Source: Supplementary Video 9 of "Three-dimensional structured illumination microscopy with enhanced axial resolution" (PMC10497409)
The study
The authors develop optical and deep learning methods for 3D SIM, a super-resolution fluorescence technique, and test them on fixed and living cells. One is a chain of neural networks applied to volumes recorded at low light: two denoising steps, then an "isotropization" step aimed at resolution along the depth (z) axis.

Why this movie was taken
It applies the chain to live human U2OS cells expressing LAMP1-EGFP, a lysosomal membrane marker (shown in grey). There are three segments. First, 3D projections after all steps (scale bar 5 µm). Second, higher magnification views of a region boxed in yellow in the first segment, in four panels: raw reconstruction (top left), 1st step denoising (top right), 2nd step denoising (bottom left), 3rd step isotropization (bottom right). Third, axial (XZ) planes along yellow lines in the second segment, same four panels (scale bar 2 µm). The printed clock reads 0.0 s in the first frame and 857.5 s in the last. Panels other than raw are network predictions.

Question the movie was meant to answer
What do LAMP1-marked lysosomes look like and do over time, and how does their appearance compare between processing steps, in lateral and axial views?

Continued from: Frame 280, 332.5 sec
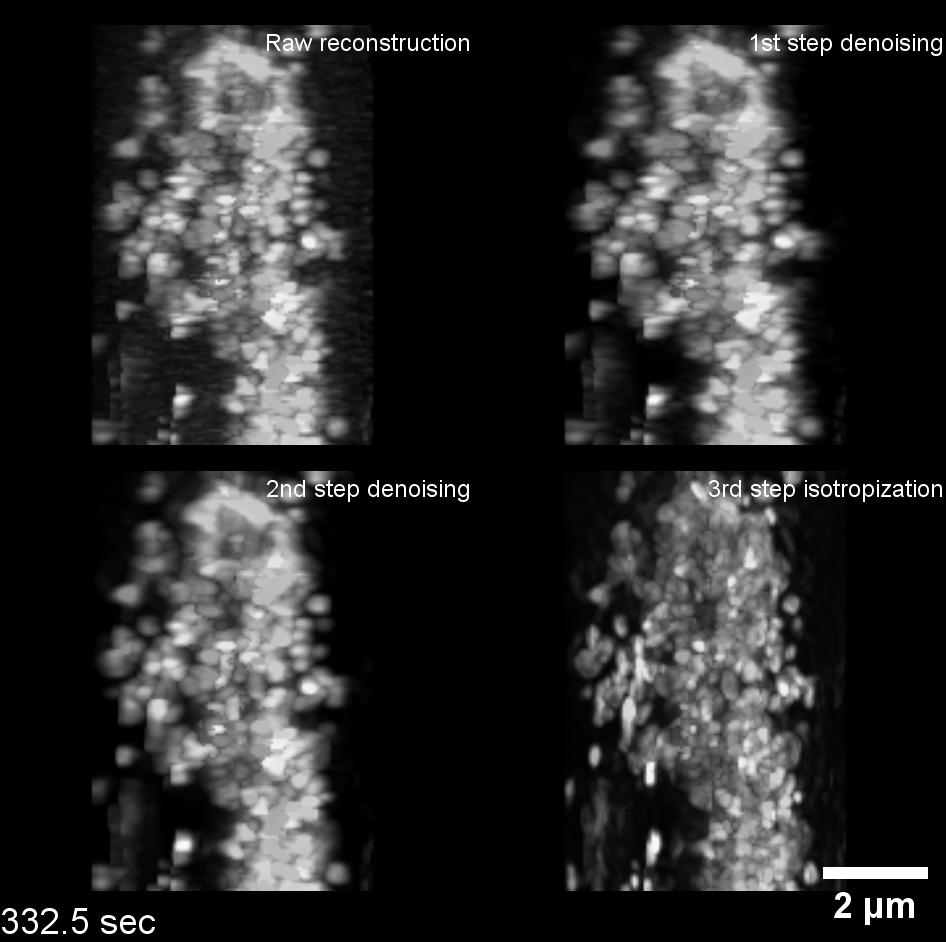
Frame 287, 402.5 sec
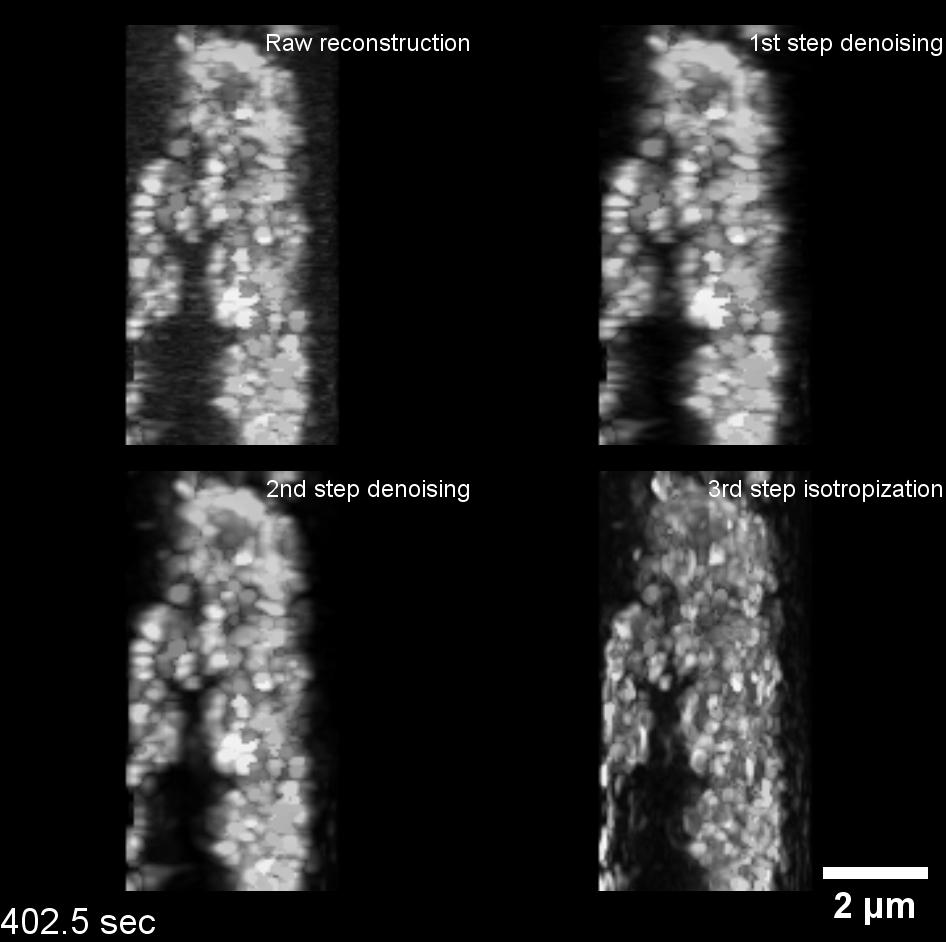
The lysosomes of the central pile keep their heights along the turning axis over these 70 seconds, and the nearly edge-on view shows that they do not fill the cell's depth evenly. A dense column about 2 µm thick runs along one side. A smaller group lies on the other, across a LAMP1-poor gap of roughly half a micrometre that opens below into a wider space. The gap widens even while the clock stands still, so the turn exposes it rather than the groups parting. Unlabelled structures such as Golgi, ER or the nuclear edge probably occupy it. The outer group ends abruptly at the volume's edge, so it may continue beyond the imaged depth.

The large upper body keeps its LAMP1 cap and dim interior, though isotropization still shows mainly fine grains there. The bright clump in the lower column is weak after isotropization, so it is not evidence of LAMP1 accumulation or fusion. No motor run can be followed securely.

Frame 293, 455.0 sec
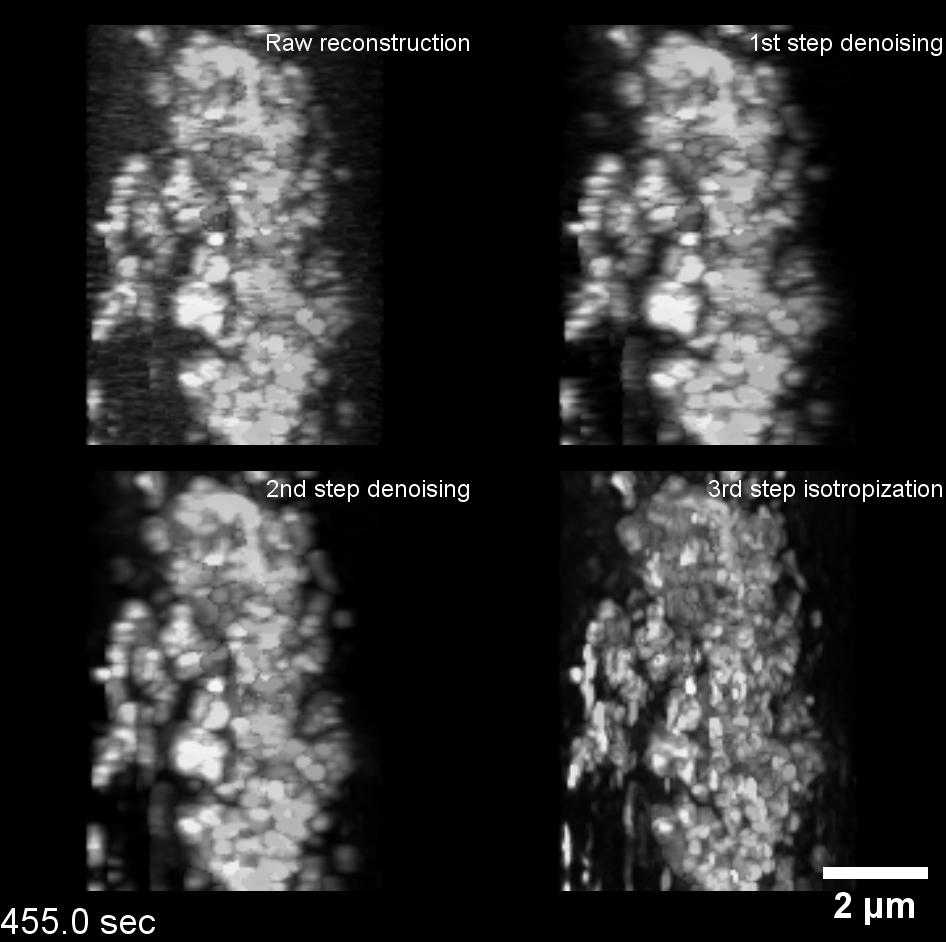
The central pile's lysosomes mostly keep their heights over these 52 seconds, while the view, now past edge-on, separates groups that had overlapped. The bright lower clump, the round compartment above it and the small bright vesicle above that keep their order and shift by only about 0.1 µm along the turning axis, so they probably sit in a stable local cluster. Isotropization draws the clump as several rounded outlines, favouring adjoining vesicles over one large lysosome. On the opposite flank, single vesicles and a short curved compartment become exposed.

The upper body keeps its cap and small internal bright structure, but its dim interior narrows, even between views at the same clock time, so this is not evidence of filling or collapse.

One bright vesicle does leave the outer group's edge. At 437.5 s it is a small bulge on the outermost row. By 455 s it stands clear, about 0.15 µm further out and 0.25 µm down the turning axis, also in the raw reconstruction. The turn between these views is too small to explain this, so the vesicle probably moved about 0.3 µm in 17.5 s. A short motor step or detachment from its neighbours would fit, and nothing here separates them.

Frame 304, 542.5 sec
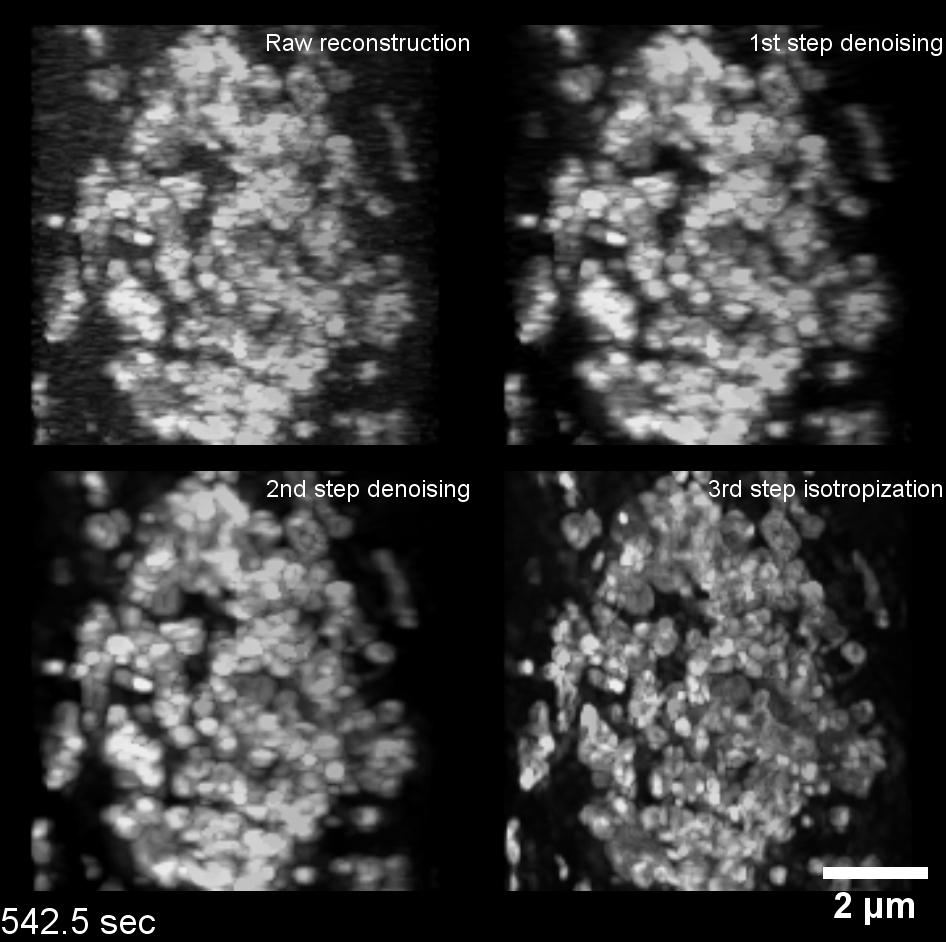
The central pile's lysosomes still hold their heights along the turning axis over these 87 seconds, and the opening view shows looser packing than the edge-on stack suggested. An elongated, gently curved compartment about 1.5 µm long lies clear of the flank and keeps its height and shape from 472.5 s onward, consistent with a lasting tubular lysosome rather than a brief fission intermediate.

The vesicle that appeared at the outer group's edge stays within about 0.15 µm of its height, so it is probably tethered or paused. The bright lower clump spreads into an oblique row of adjoining bodies, supporting a group over one giant lysosome. Its upper neighbours keep their heights but separate sideways from it, so my earlier "stable local cluster" probably overstated their contact in depth.

The upper body's bright cap also becomes patchier, weakening the idea of one continuous membrane. Beside it, a compartment about 0.8 µm wide with a speckled interior, visible even in the raw reconstruction, may be multivesicular. No fusion or motor run can be followed.

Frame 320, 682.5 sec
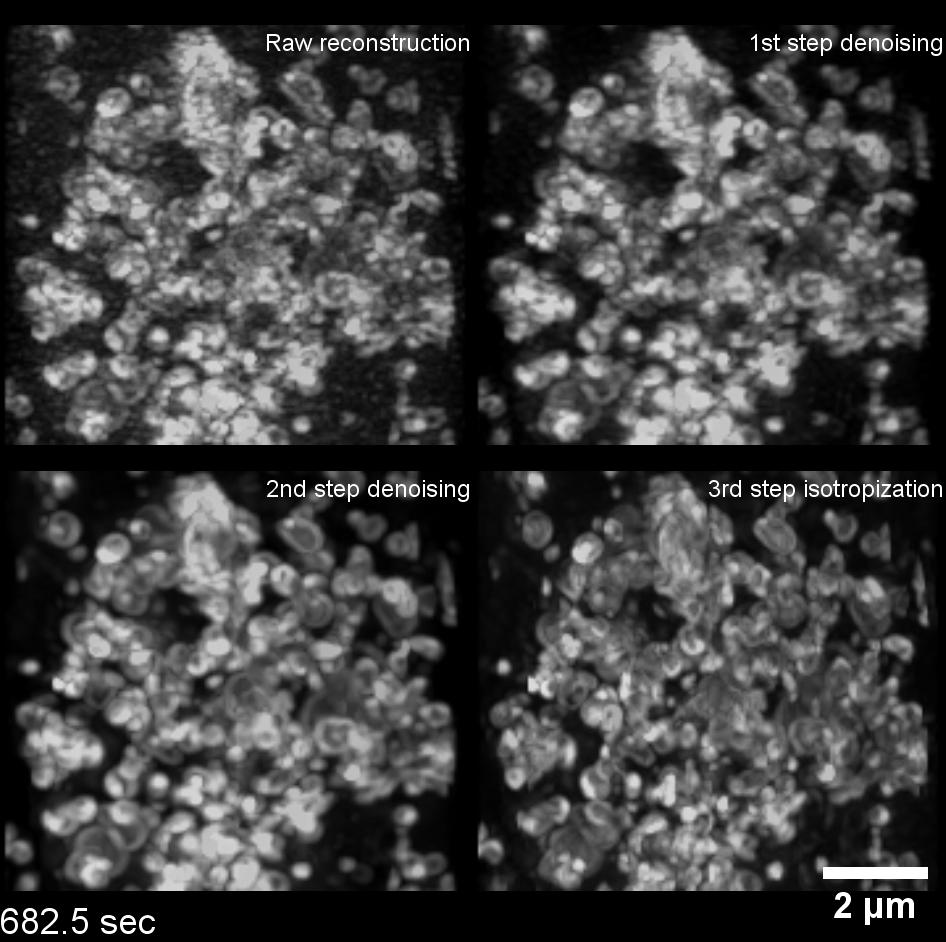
The central pile's lysosomes still keep their heights along the turning axis over these 140 seconds, and the return toward a face-on view makes them hollow again. Rings reappear widely, even in the raw reconstruction, so the earlier solid blobs reflected coarse depth resolution, not filled lumens.

The bright lower clump now opens into a compact cluster of small vesicles at nearly its old height, confirming adhering or crowded organelles rather than one giant lysosome. The upper body again shows a dim oval interior beneath its cap; isotropization draws several curved outlines there, leaving enclosed membranes and overlap both possible. Its speckled neighbour resolves into an oblique oval with an inner outline, so one enclosed body or folded membrane may fit better than many small vesicles.

Rings about 0.8–1 µm wide also emerge on both lower flanks, gradually with the turn, so they were probably uncovered rather than formed by fusion. The tubular compartment keeps its height, though the region's edge now seems to clip it.

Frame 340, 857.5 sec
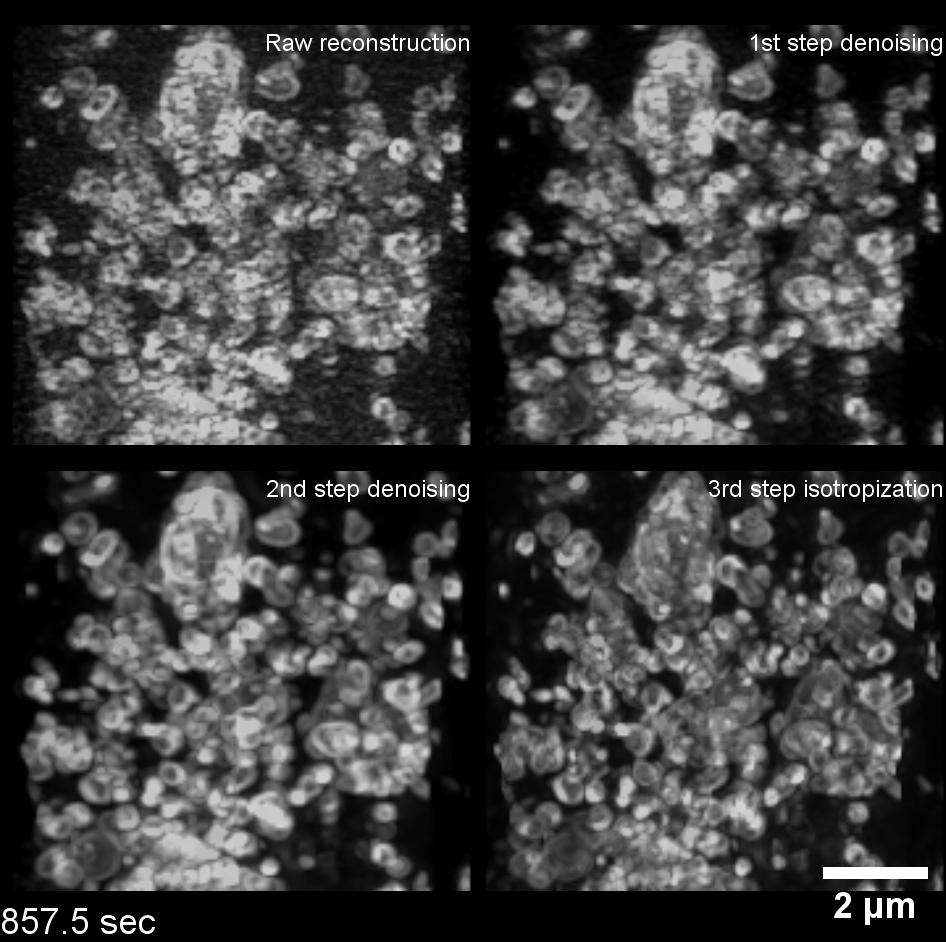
The pile's largest compartments finish the recording in place, and the near-face-on view shows them as containers with structure inside. In the upper body, a LAMP1 outline about 1.2–1.4 µm wide and 1.5 µm tall surrounds bright internal bodies from roughly 720 s, also in the raw reconstruction. The contents look different from view to view. This strengthens the multivesicular or autolysosomal reading, though overlap is not excluded, and growth from the 0.7–0.9 µm ring seen earlier cannot be claimed, since the two may be different outlines.

The ring on the lower flank, which I treated as a separate compartment, now sits at the base of a dimmer envelope about 1.6 µm wide. It holds its height within about 0.1 µm, so it may be enclosed, docked or merely overlying.

The upper body's neighbour rounds from an oval into a blunt triangle, yet the raw reconstruction still shows bright spots and a curved line inside it, so enclosed bodies or folded membrane both remain possible. Small vesicles keep changing neighbours, but no motor run, fusion or fission can be followed securely.

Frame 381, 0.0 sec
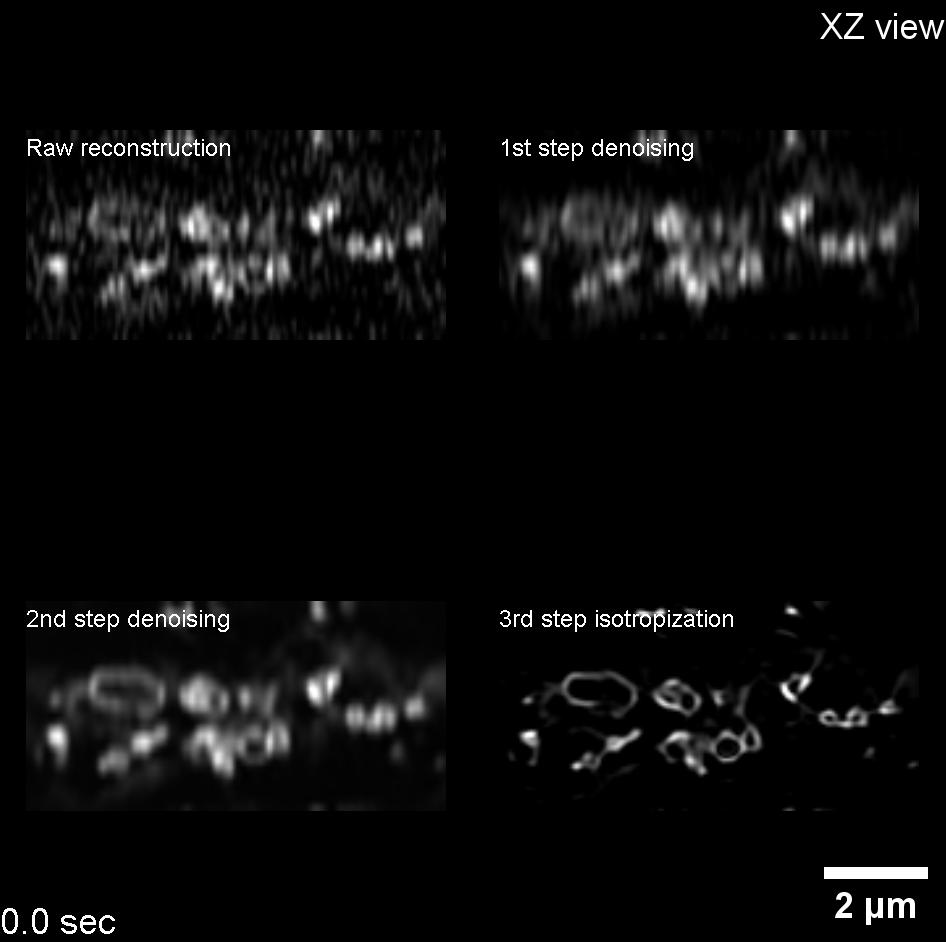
The central pile's lysosomes now appear in a single axial slice back at the start of the recording, so this is a new cut through the cell, not a change in it. They form two loose tiers about 1 µm apart, spanning nearly 2 µm, and thin to a single row on one flank. The LAMP1-poor space between tiers strengthens the multilayered-pile reading, since a slice avoids projection overlap.

One compartment has a closed outline about 1.4 µm wide but only 0.7–0.8 µm deep. It may be flattened by the thin cell, or be a lengthwise cut through an elongated lysosome. Below the middle group, a ring about 0.5 µm across looks nearly round. Both are faintly traceable in the raw reconstruction, but isotropization sharpens them most, and its fine threads between vesicles should not be taken as real tubules. The plane misses the large upper body, so it cannot test whether that body encloses membranes.

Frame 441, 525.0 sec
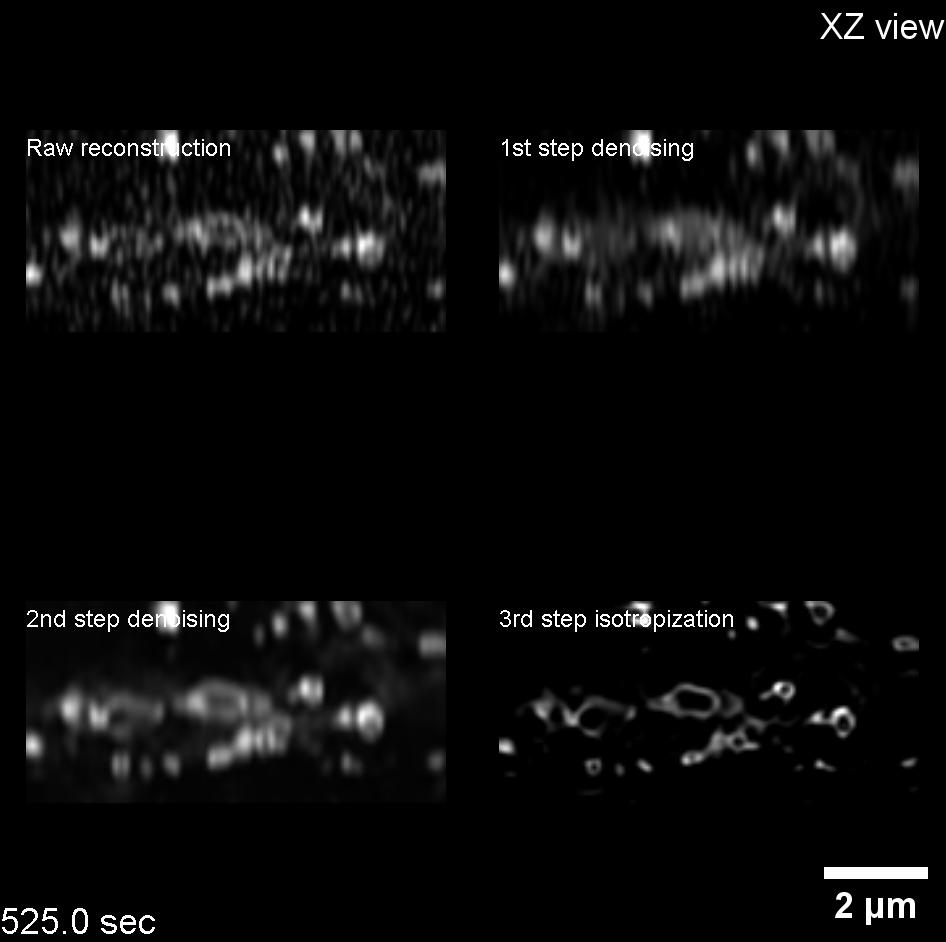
The pile's two large upper-tier compartments stay near their starting places for almost nine minutes, while the smaller lysosomes around them are repeatedly rearranged. The middle one appears as a bright compact body at first, then opens by about 52 s into a flattened ring, already about 1.1 µm wide and 0.6–0.7 µm deep. From 175 s its lumen keeps nearly the same size, about 0.7 by 0.4 µm. This quick opening followed by stability suggests that a broader part of a shifting organelle entered the slice, rather than progressive swelling.

Its neighbour settles only about 0.2 µm by 87.5 s, and the middle ring settles about 0.1 µm with it, so part of this is shared. A smaller body touches the neighbour's underside from about 52 s and is gone by 315 s, a possible passing contact. The neighbour then becomes dimmer and incomplete; an outline opening on one side probably means tilting or sliding out of plane, not membrane rupture.

Vesicles exchange faster in the lower tier: the early round ring is soon lost, and a bright ring-like group beneath the middle compartment at 437.5 s has given way to an oblique chain by 525 s. An elongated body about 1 µm long on the flank at 175 s is compact by 262.5 s, perhaps turning end-on. A single plane cannot distinguish such movements from fusion or fission.

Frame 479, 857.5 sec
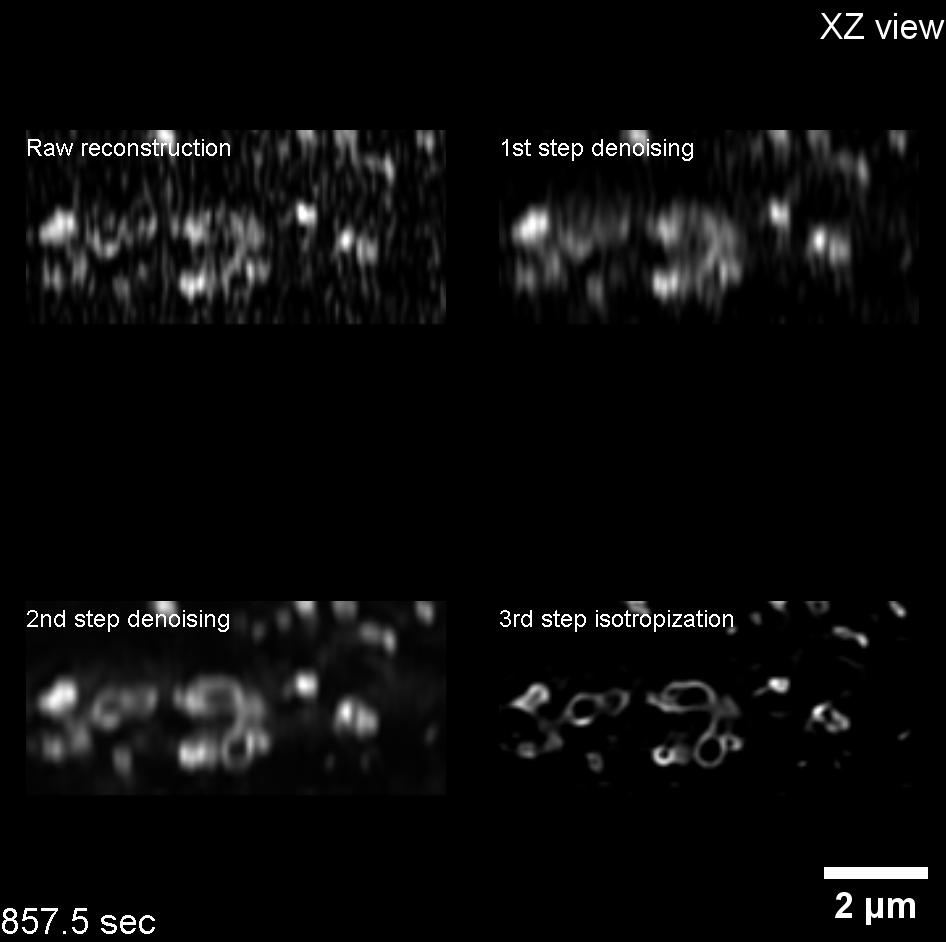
The upper-tier compartments keep their places to the end of the recording, while the smaller lysosomes below and beside them are still being rearranged. The middle ring stays about 1 µm wide and 0.5–0.6 µm deep, with no sustained swelling. Its neighbour, which had looked open, shows a closed oval about 0.6 µm across by 857.5 s beside a fainter loop, with a U-shaped trace even in the raw reconstruction. That supports my view that its membrane had tilted or slid out of plane rather than ruptured.

Beneath the middle ring, the oblique chain gives way by 560 s to a round compartment about 0.5 µm wide. It is hidden by brighter bodies at about 735–770 s, then a similar ring, about 0.6 µm wide, is back in nearly the same place from 805 s to the end, so it is probably one lasting lysosome. A curved LAMP1 stem appears to join it to the middle ring at about 595 s and again at 857.5 s. It shows before isotropization and recurs, so it is more credible than the fine threads. It runs along the depth axis, where blur is worst, so a tubule, a contact or another organelle cut edge-on all remain possible.

A bright vesicle beside the neighbour peaks near 735 s and is lost by about 840 s, while a body next to it brightens. Movement through the slice could explain this, so fusion remains unproven.

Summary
LAMP1-EGFP outlines the lysosomes and late endosomes of this U2OS cell, mostly as small rings or dots, with many tubular forms and some large bodies. In other work, dynein draws such organelles inward along microtubules, kinesins move them outward [PMC9452499], and fusion and fission exchange contents. The cell keeps one layout for 857.5 s: a central pile, scattered vesicles and dense corner clusters. Allowing for the view turning to the opposite face, the main clusters, packed body and 2 µm vacuole occupy matching places at the start and end. Edge-on views (about 385–402 s) show a layered centre and a thin corner.

Shapes change more than layout. Elongated organelles become less common, and one long tubule, still visible at 525 s, is no longer seen from 560 s while its bulb stays in place. Small vesicles change neighbours throughout. Transport is suggested by one vesicle shifting about 0.3 µm by 245 s (0.6 µm by 262.5 s if its last step is the same vesicle), and by another moving about 0.3 µm out of a row between 437.5 and 455 s. In the axial slice, upper-tier compartments persist while lower vesicles rearrange. No fusion or fission could be established. Large compartments are probably held by crowding and tethers while motors move smaller ones.

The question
Partly answered. Lysosomal form and persistence are clear: face-on projections (0 and 787.5 s) show rings, dots, tubules and large bodies in a lasting layout. Rotation, overlap and single slices leave most small-vesicle dynamics unresolved.

Laterally, rings appear even in raw data, and denoising mainly removes speckle (682.5 s). Axially, raw and denoised vesicles blur in depth; isotropization gives narrower outlines (332.5 s). In XZ at 857.5 s, first-step denoising leaves haze, second-step denoising shows rings, and isotropization thins them into closed outlines. Without an independent reference, faint threads and exact membrane shapes remain predictions.

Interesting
The pile's large upper body seems to contain smaller bodies, also visible raw (from about 720 s). It could be multivesicular or autolysosomal. Confidence is moderate because overlap is possible. Correlative electron microscopy, with LC3 and CD63 labelling, would test this.

Dense lysosome clusters persist at several cell corners for 14 minutes. Their persistence is fairly certain, the cause is not. They could be anchored, or maintained by balanced delivery and return; in other cells, Arl8 and SKIP, which link lysosomes to kinesin-1, are needed to spread lysosomes outward [PMC3240744]. Photoactivating one cluster would measure exchange; Arl8b or kinesin-1 depletion and nocodazole would test transport.

Isolated organelles become rounder: those at least twice as long as wide fall from about 27% (0–88 s) to about 18–20% (700–788 s), at matched angles to face-on. Confidence in the shape change is moderate, because outlines are predicted and the two faces are opposite; confidence in any cause is low. It could mean tubule retraction, fission or mild swelling, perhaps from light stress. Fixed-view imaging across light doses, with cells left unilluminated until the end and pH or damage reporters such as galectin-3, would separate stress from normal remodelling.

